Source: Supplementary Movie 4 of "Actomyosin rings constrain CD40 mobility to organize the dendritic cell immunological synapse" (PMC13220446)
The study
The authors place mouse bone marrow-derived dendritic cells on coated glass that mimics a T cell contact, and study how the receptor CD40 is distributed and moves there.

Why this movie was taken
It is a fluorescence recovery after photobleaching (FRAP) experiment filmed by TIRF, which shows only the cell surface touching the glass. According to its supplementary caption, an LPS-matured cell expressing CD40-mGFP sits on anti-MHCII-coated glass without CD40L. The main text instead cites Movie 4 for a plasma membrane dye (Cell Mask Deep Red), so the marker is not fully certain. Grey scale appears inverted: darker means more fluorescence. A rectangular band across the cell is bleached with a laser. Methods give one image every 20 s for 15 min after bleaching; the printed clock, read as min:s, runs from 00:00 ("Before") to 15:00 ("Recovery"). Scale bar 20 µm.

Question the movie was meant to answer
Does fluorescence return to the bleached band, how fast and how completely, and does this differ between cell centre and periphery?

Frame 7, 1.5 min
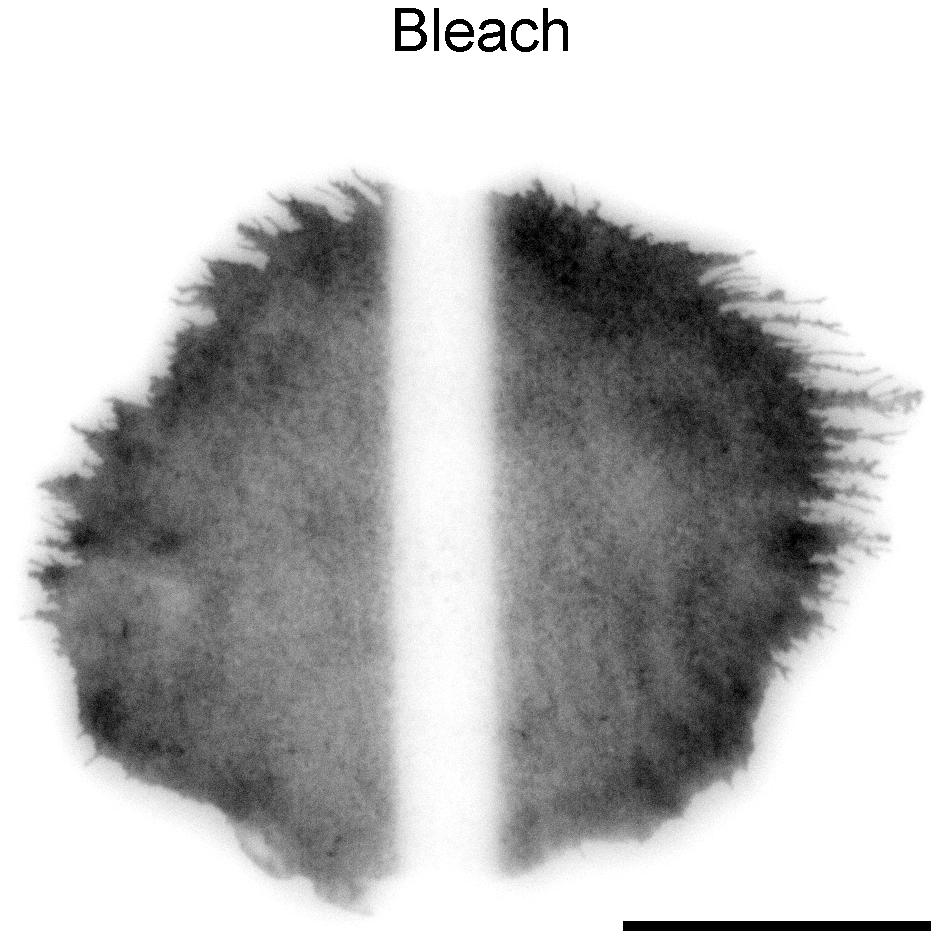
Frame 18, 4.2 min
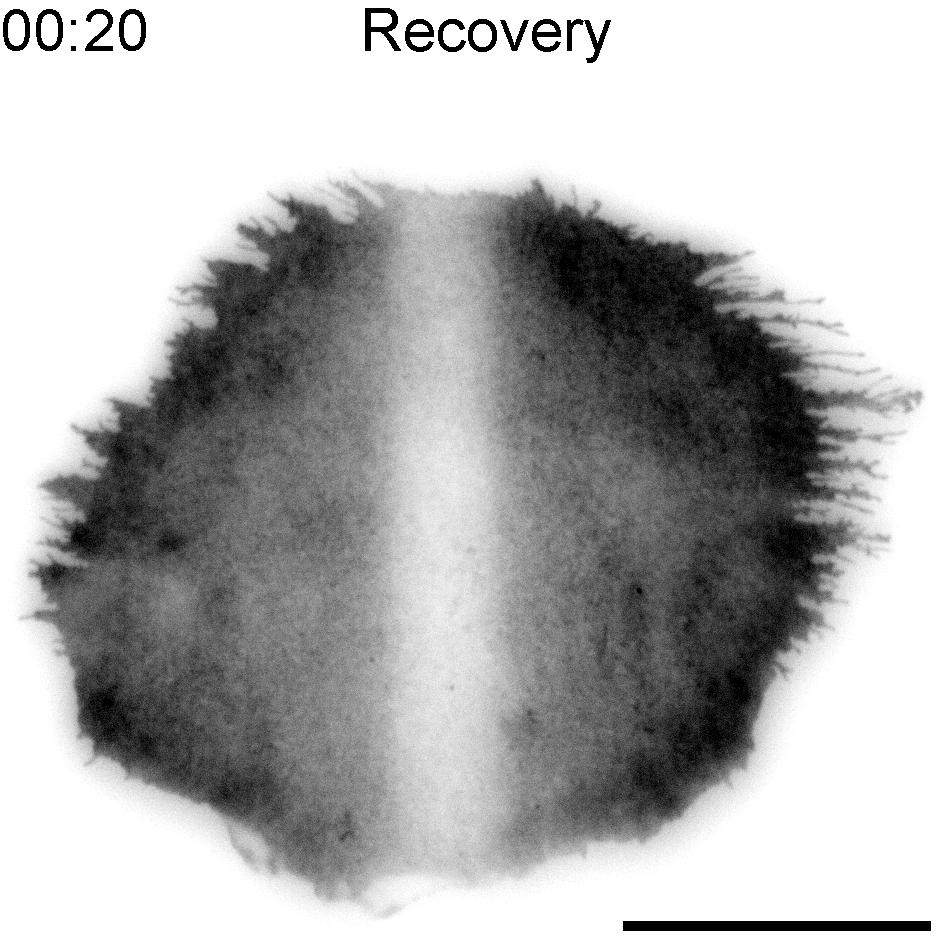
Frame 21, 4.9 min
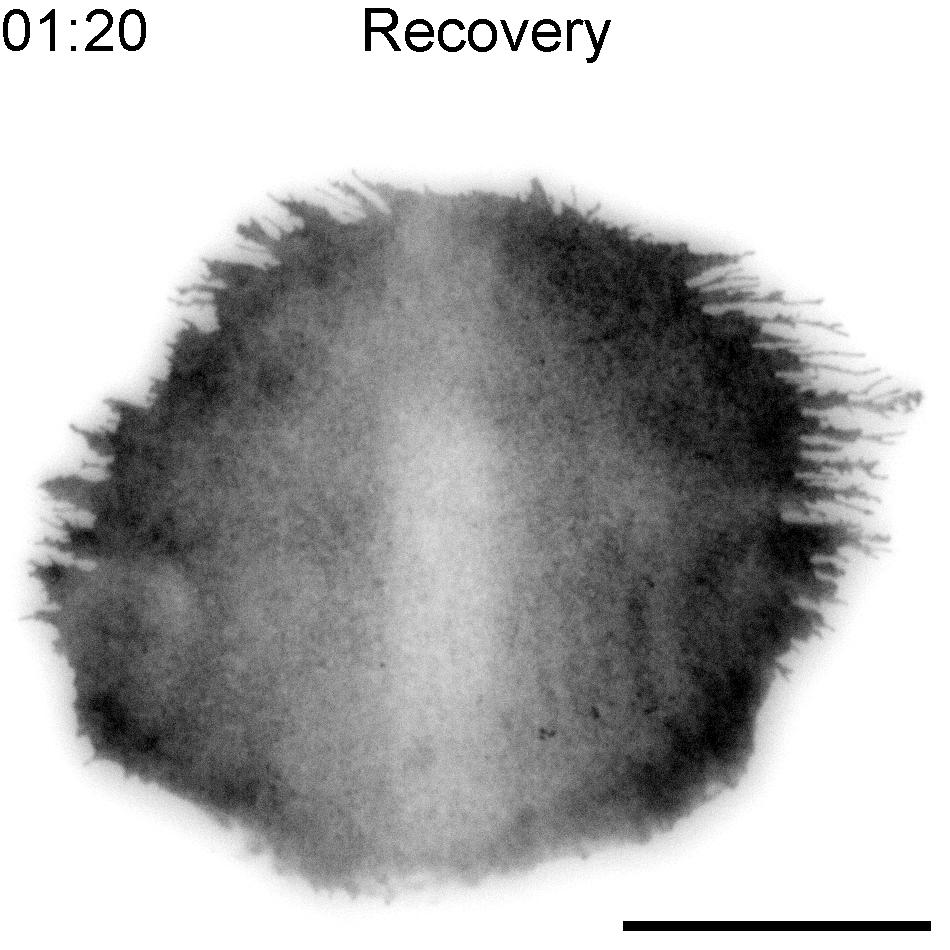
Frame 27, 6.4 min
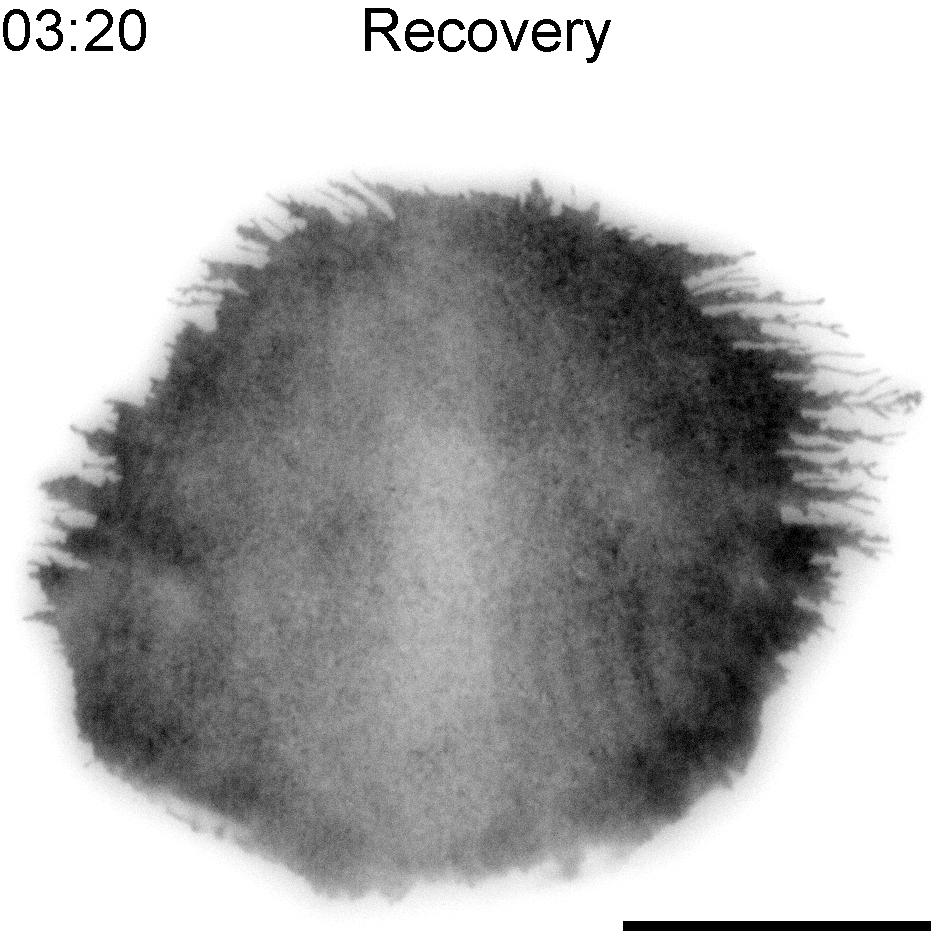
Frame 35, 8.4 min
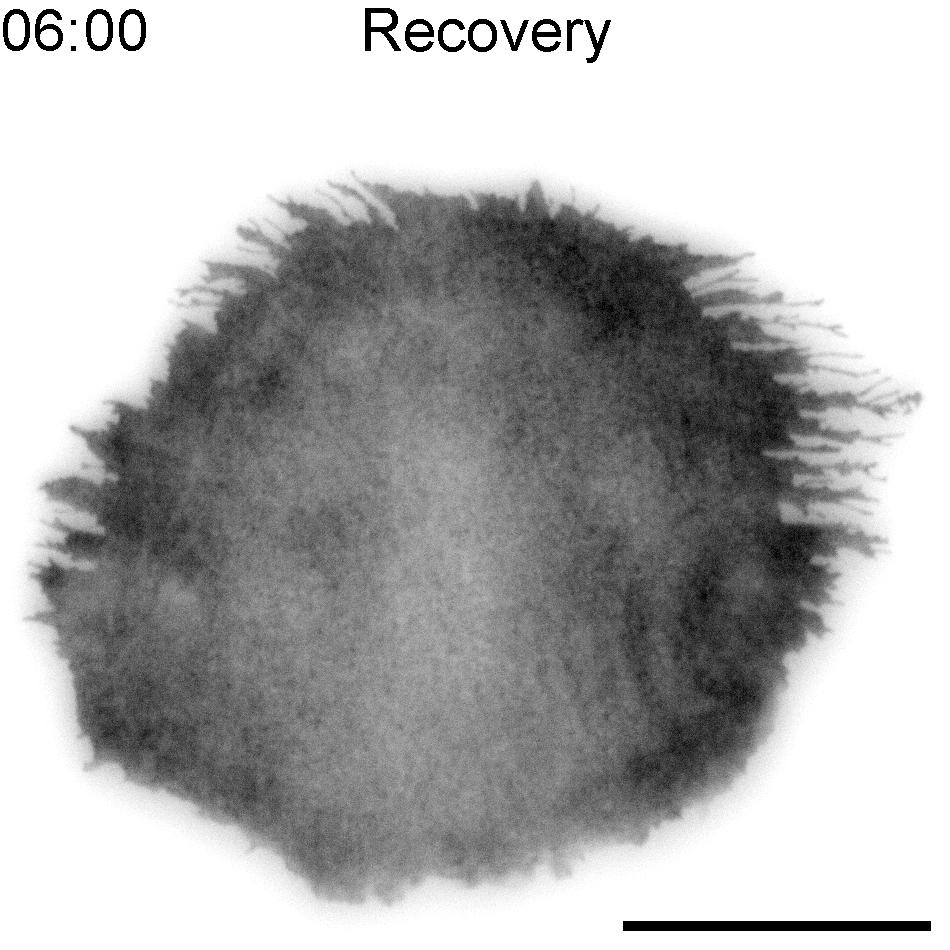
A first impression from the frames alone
The rim's enriched pattern fades after bleaching and then re-forms in about the same place. Seen: before bleaching the densest marker sits in the upper rim next to the strip. It pales from about 00:20 to 03:20, when the densest membrane is farther round, at the base of the long fibres. From about 06:00 the dark upper wedge becomes distinct again, and the rim-centre step also returns across the upper end of the strip. Inference: intact and bleached marker have mixed, yet the enrichment returns to its old position. The rim is then a dynamic steady state set by a lasting local feature (extra membrane, closer contact or reversible trapping), not a store of fixed molecules. For CD40 this would mean a peripheral preference without CD40L and without immobilisation.

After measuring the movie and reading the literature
Bleached cell edge partly regains its marker-rich patch
In the one cell filmed, the marker-rich edge beside a bleached strip paled and about five minutes later was again the densest part of the edge, partly because mobile molecules evened out the bleach over an unevenly filled surface and largely because the rest of the edge faded.

A band was bleached across a spread dendritic cell. The first reader saw the marker-rich rim beside it pale and later become enriched again in about the same place. This rests on one wedge in one cell, and the measurements that limit it come first.

The wedge barely re-darkens. Averaged over its width it rises about 2.4% from its minimum. The clear fall and rise (246 before, 192, 184, then 204) lies within 1-3 µm of the band, where the bleach had already spread; at 5-8 µm there is no rise. All six flanks of the band recover in the same way. Meanwhile the fibre base and lower right rim fade by about a fifth, which makes the wedge stand out again. The rim-centre step inside the band was steepest in the first recovery frame and then relaxed, so it was not lost and regained.

What survives is this. The densest point of the rim lay at 70-74° before bleaching, moved to the lower right for frames 20-31 and returned to 58-70° from 05:00, while overall cell brightness stayed flat. And the nearly blank band refilled to an uneven profile resembling the old one (r = 0.96). A bleached band regained its own profile in both FRAP cells opened, 2 of 2; the rim wedge has no counterpart in Movie 3.

The most likely account is mixing of mobile molecules over a surface that is unevenly filled at steady state, plus slow rim remodelling. A diffusion model tending to uniform density cannot give the rise or bring the maximum back; one tending to the prebleach density, D near 0.2 µm2/s, gives both near the band. But it fits the whole cell hardly better than the uniform one and misplaces the transient maximum, and the rim was already changing before bleaching. So a dynamic state rather than a fixed store is supported for the band; a lasting feature that restores the wedge is not shown.

The cause of the unevenness is untested. One colour cannot separate membrane amount or closer contact from receptor trapping, and a peripheral preference of CD40 is not supported: the paper's averages and examples without ligand show no rim enrichment.

The paper plots recovery in two regions of the band and calls CD40 highly mobile, which already implies exchange; the rim pattern is not described. An uneven equilibrium that persists through FRAP is an established idea (PMC3158749). As inference only: the paper's correction region lies in the unbleached periphery, parts of which lose signal here, so that correction could bias mobile fractions.

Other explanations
1. Ongoing rim remodelling or contact change unrelated to the bleach. For: wedge brightened and right rim dimmed before bleaching; far rim loses about 20%; late rises at 12-14 µm; wedge at 5-8 µm from the strip does not rise. Against: not needed for the dip and the strip's uneven refilling. About 40% as main cause of the wedge's return to first rank; nearly certain contributor.
2. Display rescaling. Against: cell mean 143-147. A scale or exposure step exists at the bleach picture (centre 153, 139, 148 in frames 6, 7, 18), but frames 18-62 carry the claim. Under 3%.
3. Fixed store of marker. Against: strip recovers 76% at top, 87% in middle by 15 min; uniform equilibrium with immobile share 0.37 ends at top/middle 1.17 (data 1.48). About 5% as full account; a minority slow fraction is allowed.
4. Strip profile merely mirrors denser flanks. Explains the early step of 2.4; a uniform equilibrium should flatten it by 15 min at the fitted D, though that model fits poorly. About 15% for the strip.
5. Vesicle delivery or exchange with the upper membrane. Not tested. About 10% as main route.

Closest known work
PMC3158749 (opened at passages), nearest in principle: FRAP modelled with the uneven prebleach distribution as an equilibrium that persists while molecules diffuse. Differs: soluble protein in cytoplasm.
PMC13220446 (source, opened): same assay and mobility; no pattern re-formation.
PMC8781834 (opened): HIV Env stays concentrated at a virological synapse while exchanging, Gag largely immobile. Differs: recycling as carrier, other cell.
PMC2855346 (opened): receptor/membrane-dye ratio stays flat at a leading edge; same caution on membrane amount, no pattern bleaching test in the passages read.
PMC7443568 (abstract only): topography changes membrane amount in the focal volume.
PMC10221041, PMC3247740 (search listings, not opened): FRAP reviews.
Left as new: one example, probably of CD40, of a rim patch partly restored after bleaching; no new principle.

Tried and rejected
My first reading, that dip-and-rise is peculiar to the sector beside the wedge: dropped, because all 6 of 6 strip flanks at 1-3 µm rise and the wedge itself at 5-8 µm does not. Whole-cell fit with free D, exponent and immobile share: rmse 18.5, too poor for a trusted immobile fraction. Rim correlation with prebleach: flat, uninformative. Left rim as mirror control: at 1-3 µm it dips and rises too (141, 135.5, 146), at 5-8 µm it falls and stays, the same as the right side, so it does not single out the wedge. Movie 3 central cluster as a non-returning control: abandoned, its enrichment within the strip rose from 0.83-0.96 to 1.11. Movie 3 flanks: mostly plain recovery without a dip. Searches in checks gave nothing closer.

